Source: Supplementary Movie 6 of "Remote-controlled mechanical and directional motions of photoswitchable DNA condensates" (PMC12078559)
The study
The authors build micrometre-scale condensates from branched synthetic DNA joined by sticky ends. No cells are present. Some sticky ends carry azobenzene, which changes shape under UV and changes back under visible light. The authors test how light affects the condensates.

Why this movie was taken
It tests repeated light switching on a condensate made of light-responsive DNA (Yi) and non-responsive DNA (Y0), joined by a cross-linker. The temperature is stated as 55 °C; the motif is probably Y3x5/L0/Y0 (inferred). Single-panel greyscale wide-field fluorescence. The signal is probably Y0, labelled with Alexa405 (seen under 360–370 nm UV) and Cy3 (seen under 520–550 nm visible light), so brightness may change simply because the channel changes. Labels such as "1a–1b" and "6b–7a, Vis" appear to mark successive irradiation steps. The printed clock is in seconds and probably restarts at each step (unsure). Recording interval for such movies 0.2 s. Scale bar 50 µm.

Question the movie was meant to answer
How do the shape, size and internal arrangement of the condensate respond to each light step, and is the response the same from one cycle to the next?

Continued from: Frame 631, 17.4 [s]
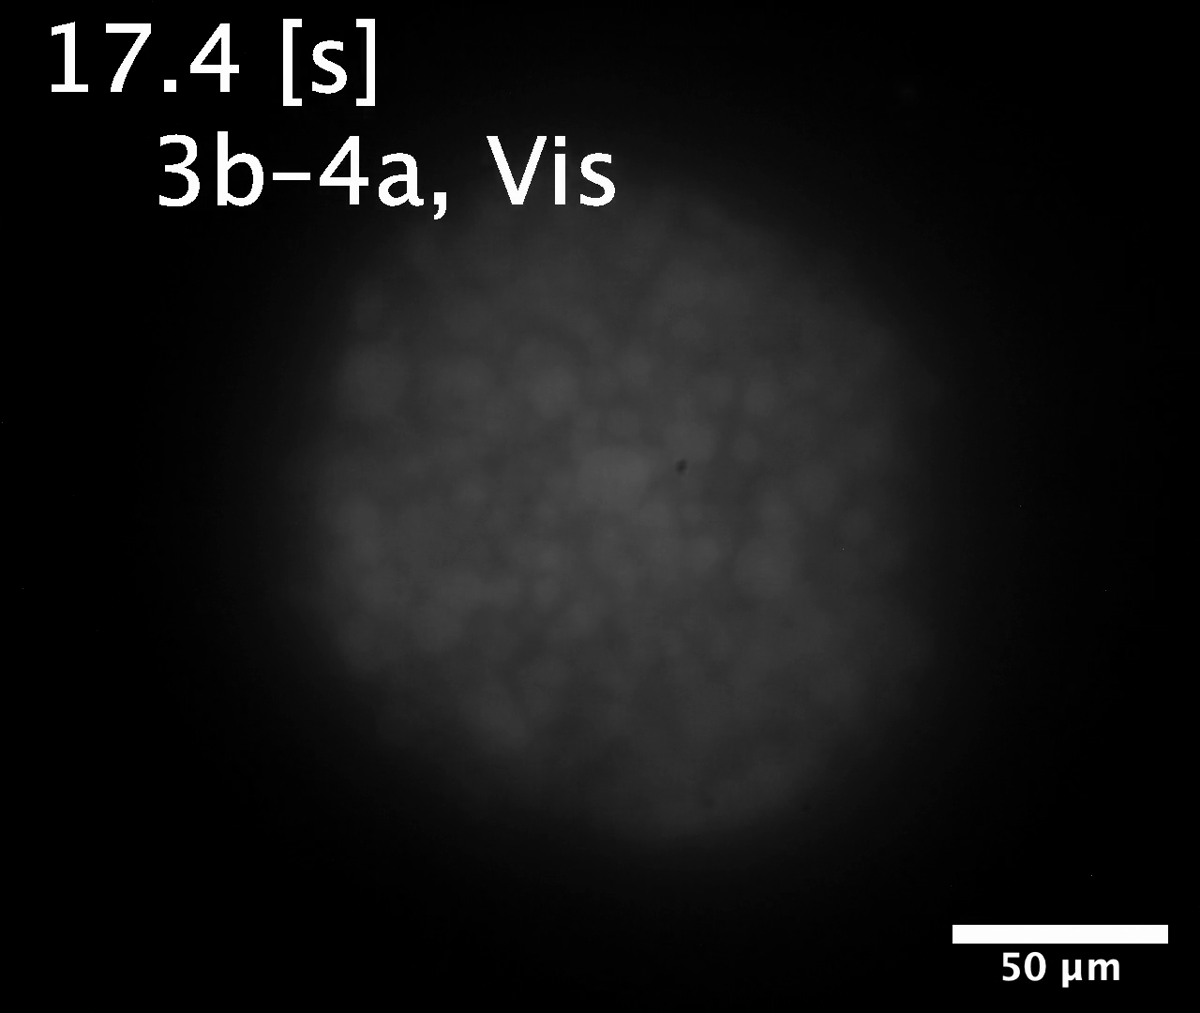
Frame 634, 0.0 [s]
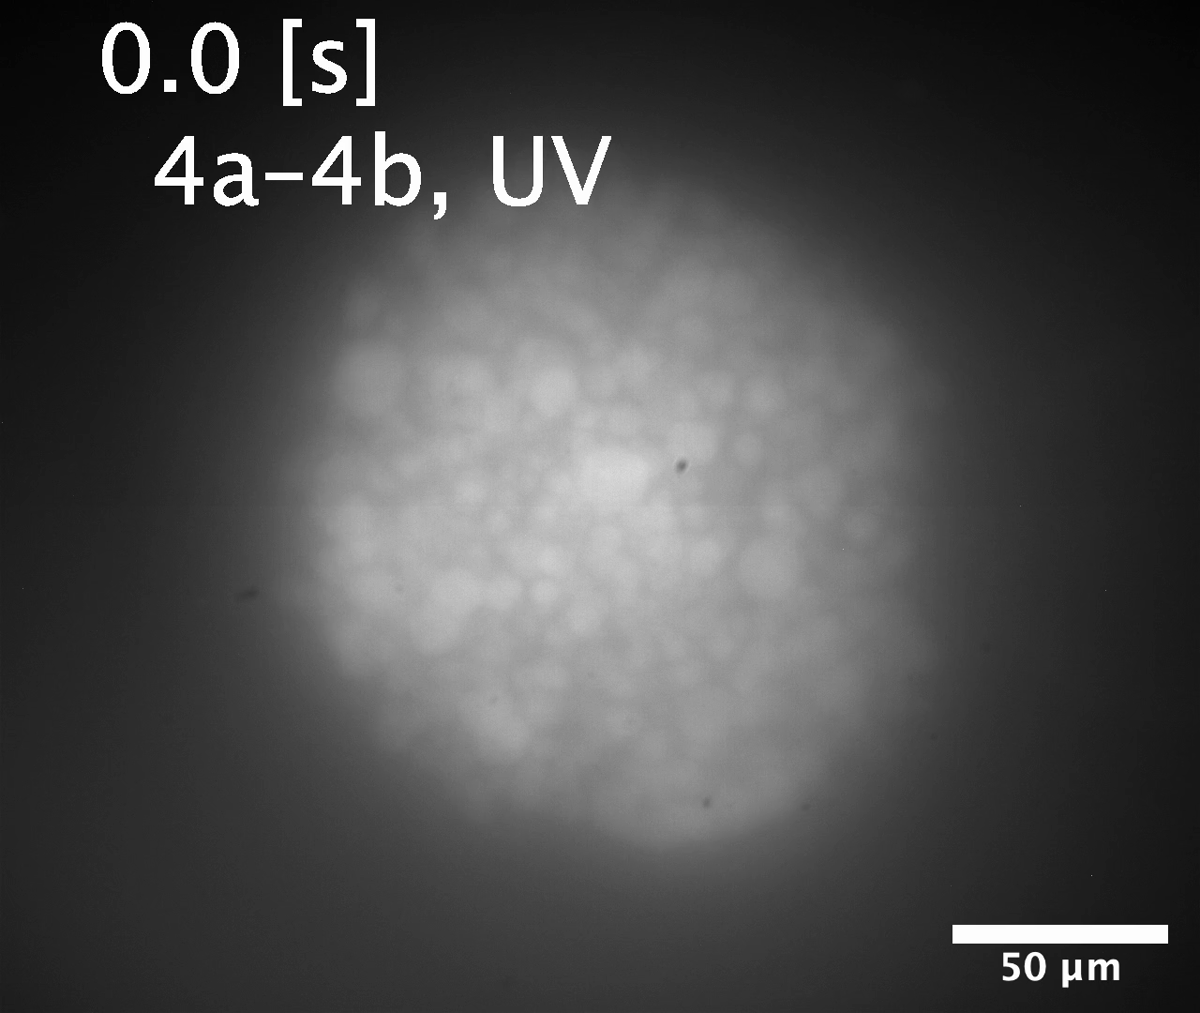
The condensate has not yet visibly responded to the fourth UV step. The large flank domain, the angular central body and their neighbours hold their positions to within about a micrometre, and the whole body stays near 147 by 155 µm. UV has only just begun, so too few Yi bonds have probably opened to swell the matrix. In the third cycle, too, only about 4 µm of widening had appeared by 0.4 s.

The sudden brightening is probably the switch from Cy3 to Alexa405, not DNA joining the condensate. The same domains appear in both channels with similar widths, as expected if both dyes report Y0, so the patchiness probably reflects real Y0 distribution, and the contrast lost during visible light was not Y0 mixing into the matrix. The haze around the condensate could be out-of-focus light or dissolved Y0; this frame cannot separate them.

The fourth swelling therefore starts from about the same recovered size as the third, slightly larger than the second, with the domain pattern carried over.

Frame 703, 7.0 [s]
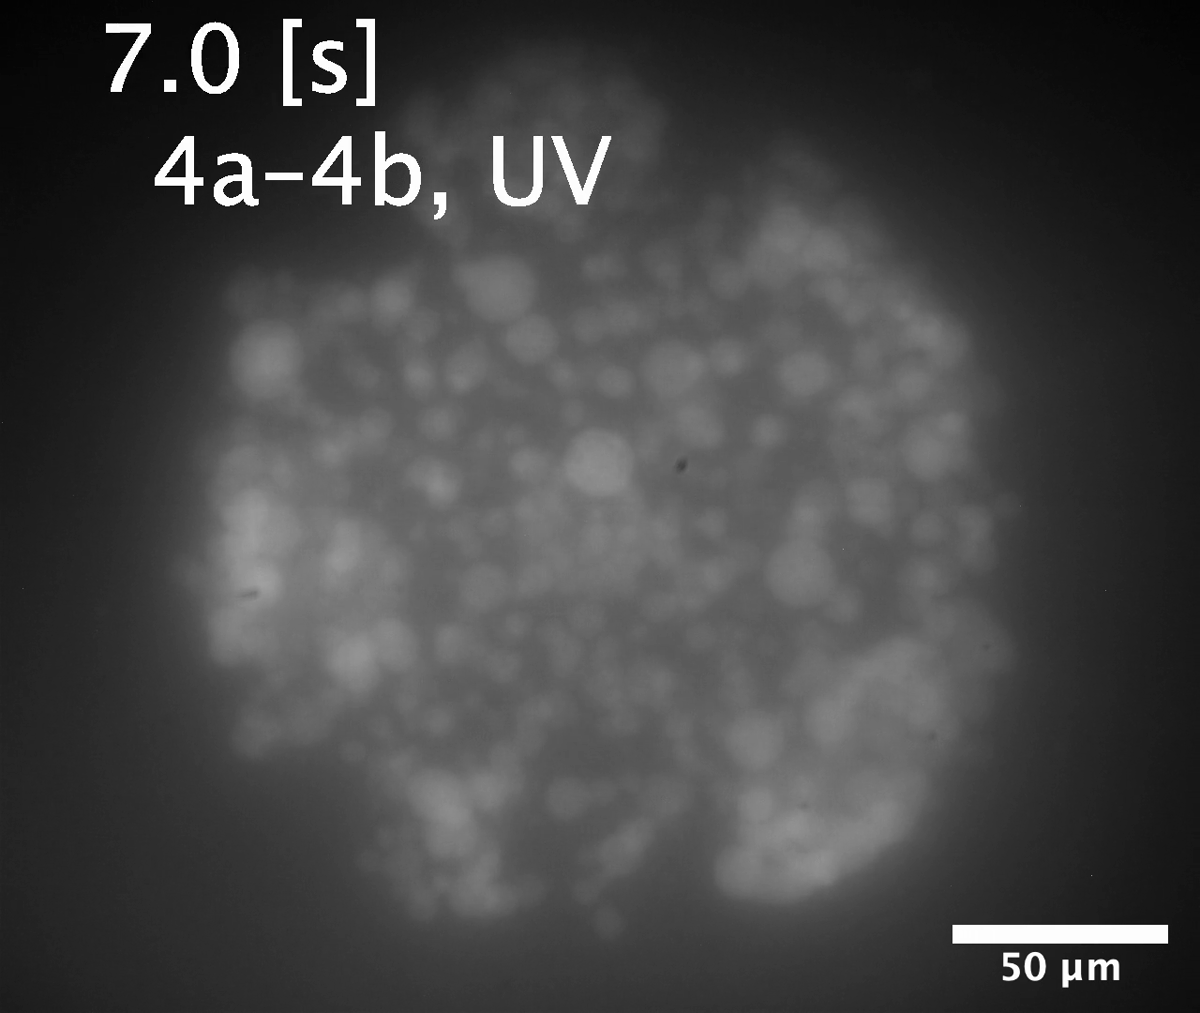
UV is loosening the Yi network a fourth time, and water uptake probably drives this swelling too, but it is slower. The condensate widens from about 146 µm to 164 µm by 2.4 s, 172 µm by 3.6 s and 189 µm by 7.0 s, whereas the third cycle reached 193 µm by 3.4 s. The large flank domain's distance from the central body grows about 1.25-fold by 3.6 s and 1.33-fold by 7.0 s, still creeping outward. Given the longer exposure, the network opens about as far as before: the flank domain ends about 133 µm from a large domain on the opposite side, as it did in the third cycle. Weaker UV or a changed network could explain the delay.

The stretch is uneven at the edge: a dense raft of domains and a neighbouring cluster pull apart along the lower rim, and a dim lobe loosens at the top. Matrix bonds probably fail along weak seams while clustered domains stay linked.

The angular central body rounds up at about 16 µm wide. This tempers my gel-like reading: the domains themselves may remain fluid, and relax once the matrix stops squeezing them, although a different view of overlapping grains could look similar. Dimming probably combines bleaching with spreading.

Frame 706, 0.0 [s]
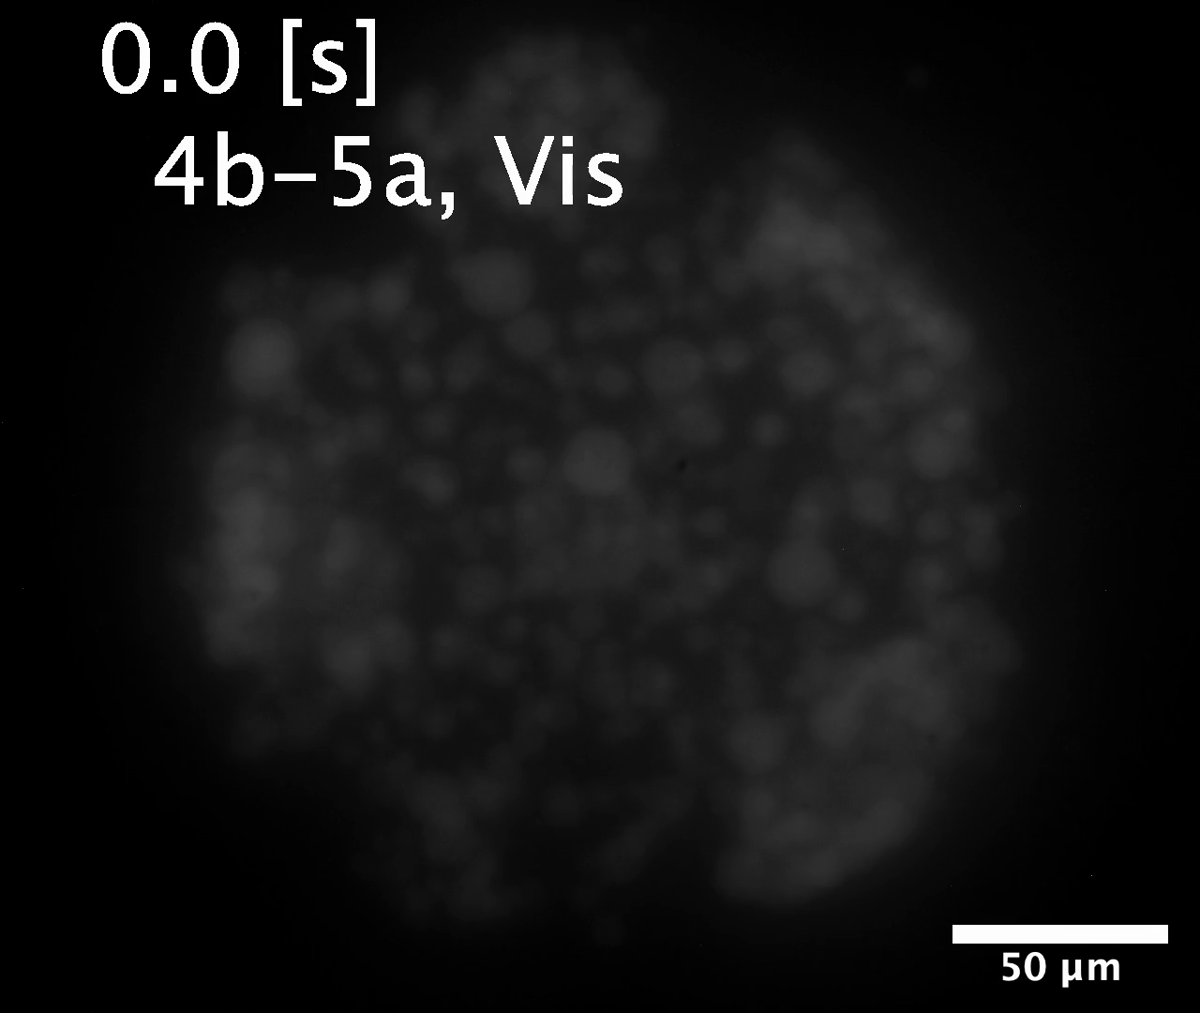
The condensate stays at its fully loosened state and shows no recovery yet. Visible light has only just come on, so too few Yi bonds have probably re-formed to squeeze water from the matrix. It still spans roughly 187 by 203 µm, with the seams at the lower rim and the dim lobe at the top still open. The central body holds its place and its rounded, 16 µm outline, while domains on opposite sides sit about 1 µm farther out. That could be the last creep of UV swelling, or a slight magnification difference between channels.

The overall dimming is probably the switch to Cy3. The gaps and surroundings darken relative to the domains, so much of the haze seen under UV is probably channel background; dissolved Y0 carrying both dyes should persist in both channels. The cluster left of the lower gap fades more than its neighbours but keeps its place, which suggests uneven illumination or bleaching rather than DNA loss. This fourth recovery will test whether the opened seams can rejoin.

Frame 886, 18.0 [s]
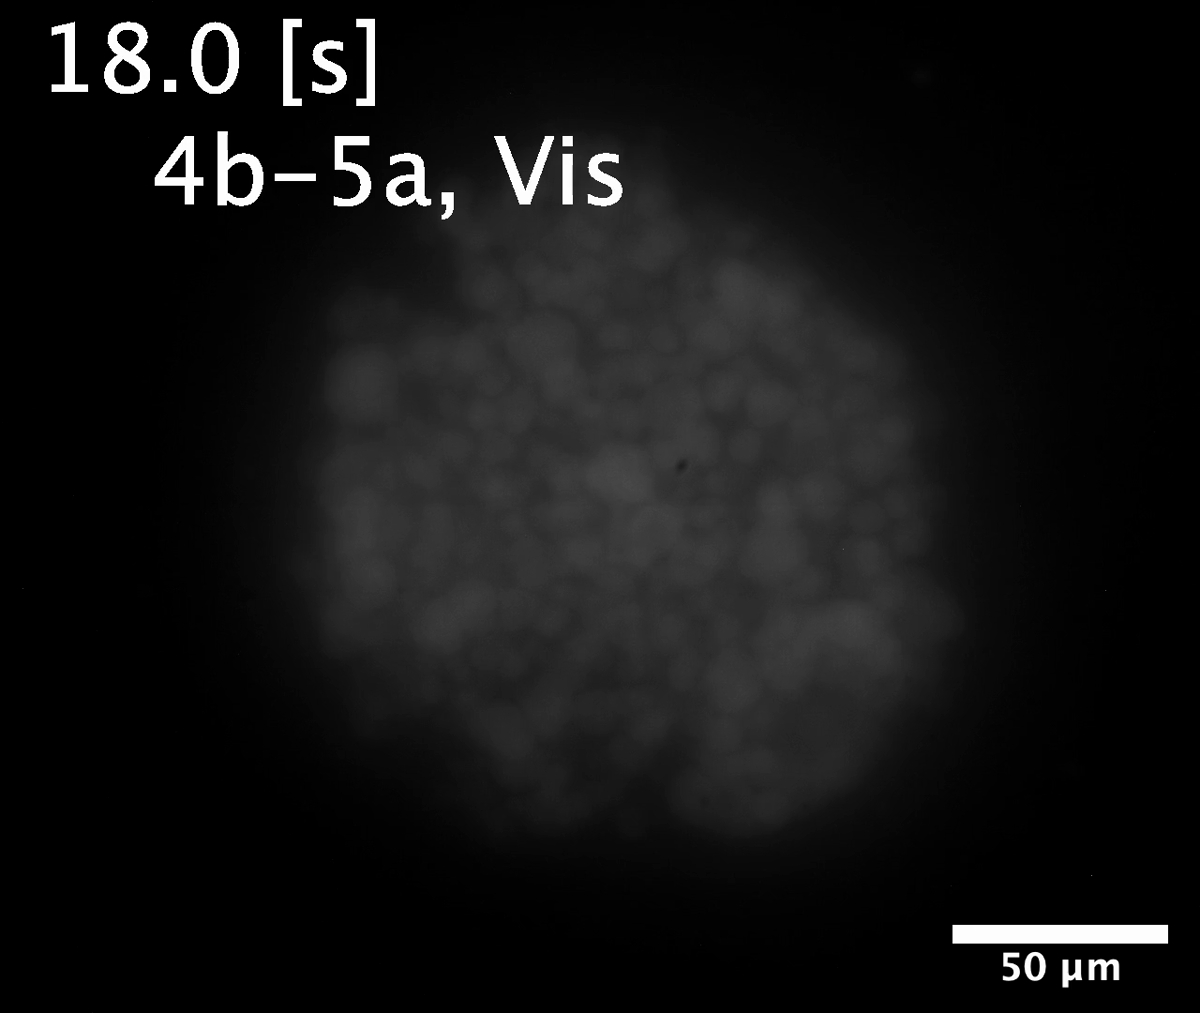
Visible light draws the loosened network together a fourth time, probably as trans azobenzene lets Yi ends re-pair and the matrix expels water. The condensate narrows from about 187 µm to 168 µm by 3.0 s, 154 µm by 9.0 s and 148 µm by 18 s. This fast-then-slow course resembles earlier recoveries, so the slower fourth swelling did not prevent contraction.

The seams recover only partly. The top lobe rejoins the body, but notches remain beside it and between the lower raft and its neighbouring cluster. Lost matrix contacts probably cannot re-form where the edges do not meet.

The central body, round when loosened, becomes angular again by about 9–12 s as its neighbours close in. That fits fluid domains squeezed by the contracting matrix, although overlap could contribute. Near the lower flank, two adjacent domains come to look like one oblong body, through contact, overlap or early fusion. The flank bearing the large domain moves inward about 22 µm and the opposite one about 13 µm, while the centre shifts about 5 µm toward the opposite flank; uneven anchoring or drift of the whole body could explain the difference.

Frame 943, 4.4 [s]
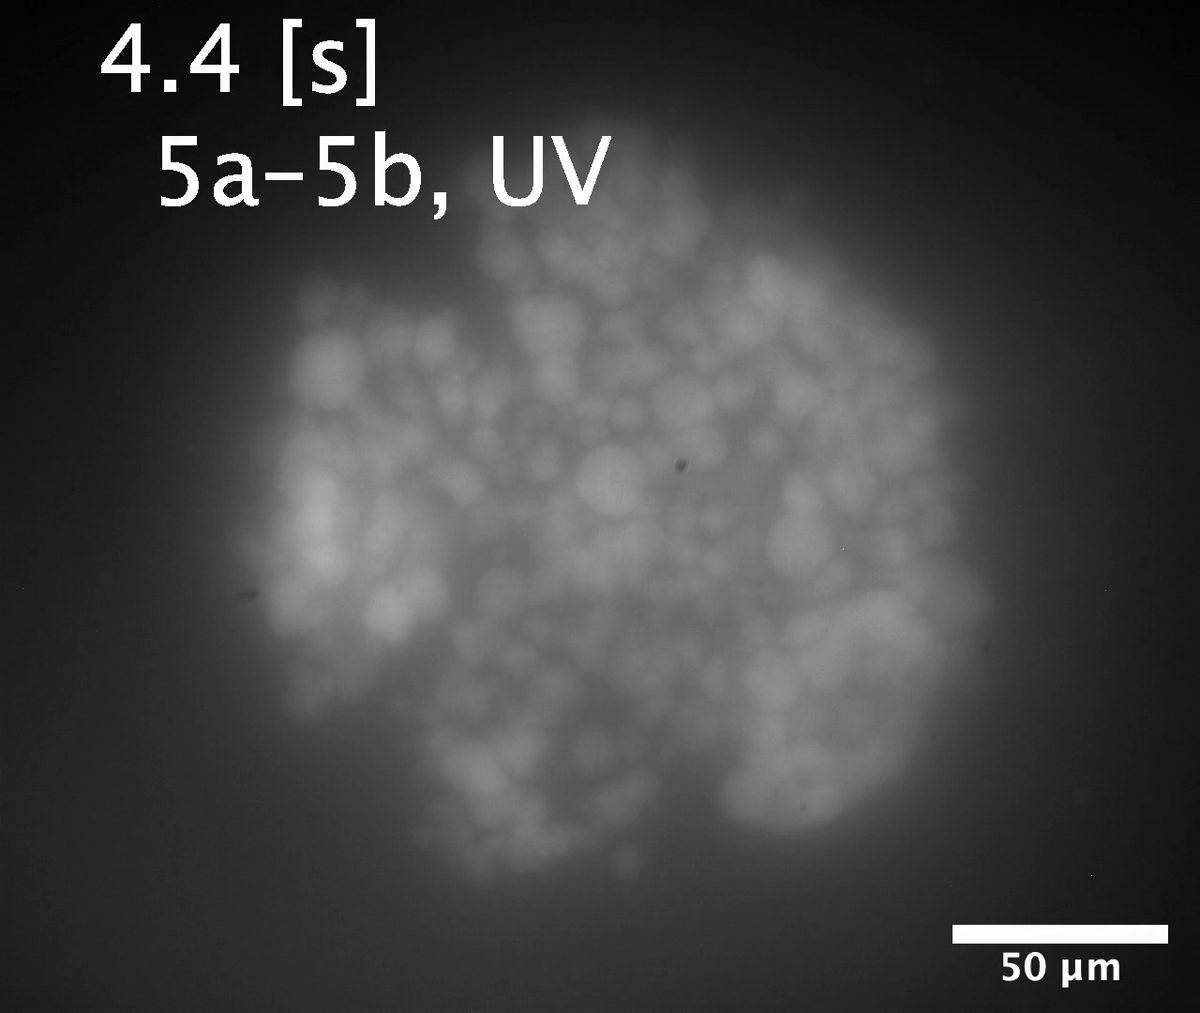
UV loosens the Yi network a fifth time, and water uptake probably swells the matrix again, but more slowly than before. After contraction had essentially stopped in visible light, the condensate widens from about 146 µm to 157 µm by 1.6 s, 165 µm by 3.4 s and 168 µm by 4.4 s, whereas the fourth cycle reached 172 µm by 3.6 s. The large flank domain moves only about 1.1 times farther from the central body. Weaker UV or a changed network could explain this, and swelling may still be under way.

The old seams reopen: notches beside the top lobe and lower raft deepen, dividing the rim into lobes whose domains mostly stay linked. This suggests that visible light left these seams weakly bonded, so strain concentrates there.

The central body rounds up again by 1.6 s, repeating the release expected of a squeezed fluid domain. The oblong body near the lower flank resolves into two touching lobes, so contact or overlap now explains it better than completed fusion.

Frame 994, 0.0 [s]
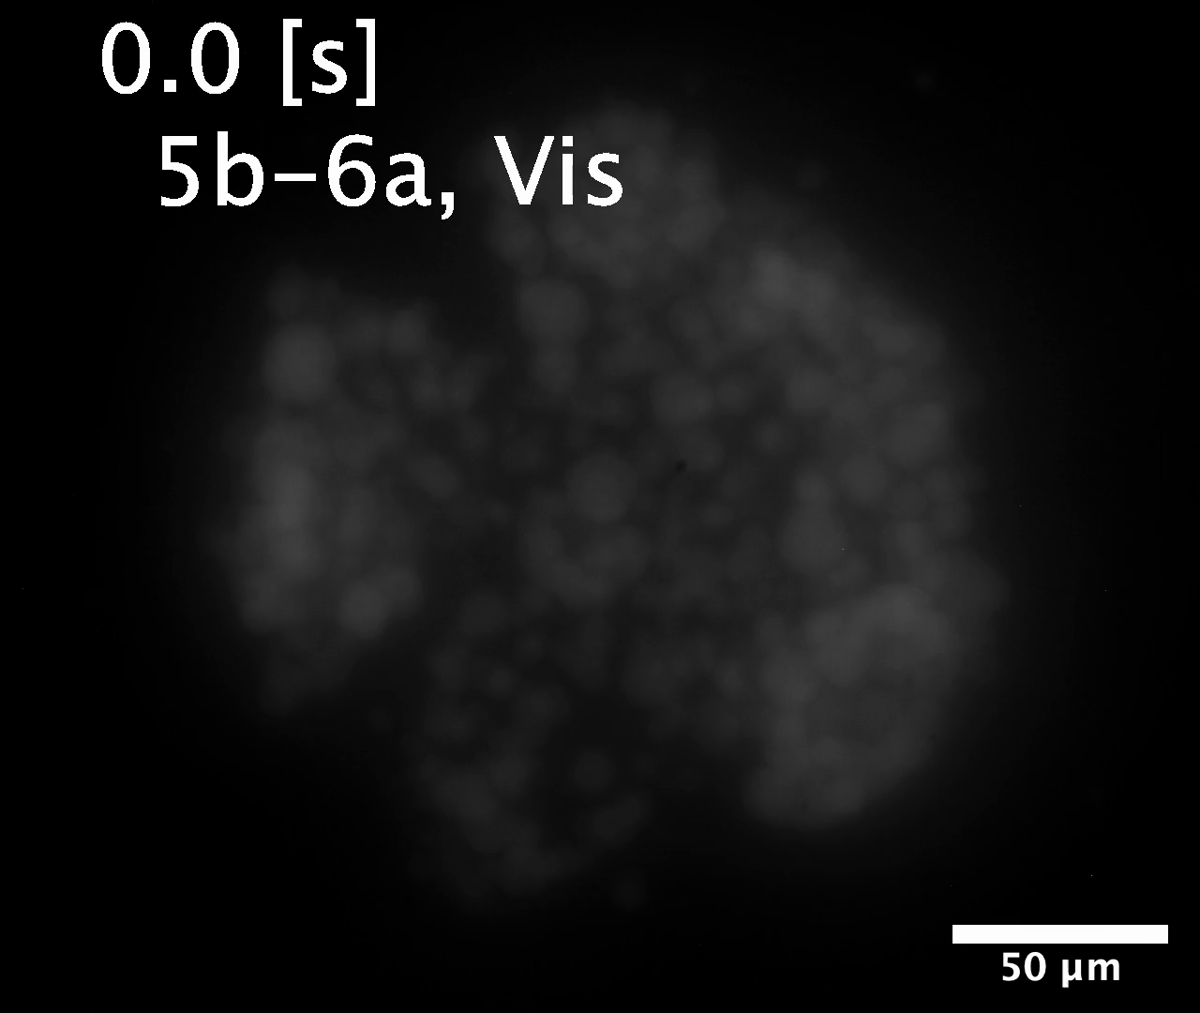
UV keeps loosening the Yi network, and the condensate creeps outward without reaching a clear plateau, widening from about 168 µm at 4.4 s to roughly 180 µm as visible light begins. This fifth step ends smaller than the fourth (about 187 µm) despite running past 8 s, so the loss of speed over the last two cycles is now also a smaller final swelling. Weaker UV, fewer azobenzenes reaching cis or a changed network are all possible; the frames cannot separate them.

Recognisable domains move about 1.07–1.12 times farther from the central body, but the gap between the lower raft and its neighbouring cluster opens from about 15 to 24 µm. Weakly bonded seams therefore yield more than the matrix within the lobes. The central body stays round at about 16 µm, and touching domain pairs remain touching, so these probably Y0-rich domains survive intact.

Contraction has not started. The dimming is probably the switch to Cy3.

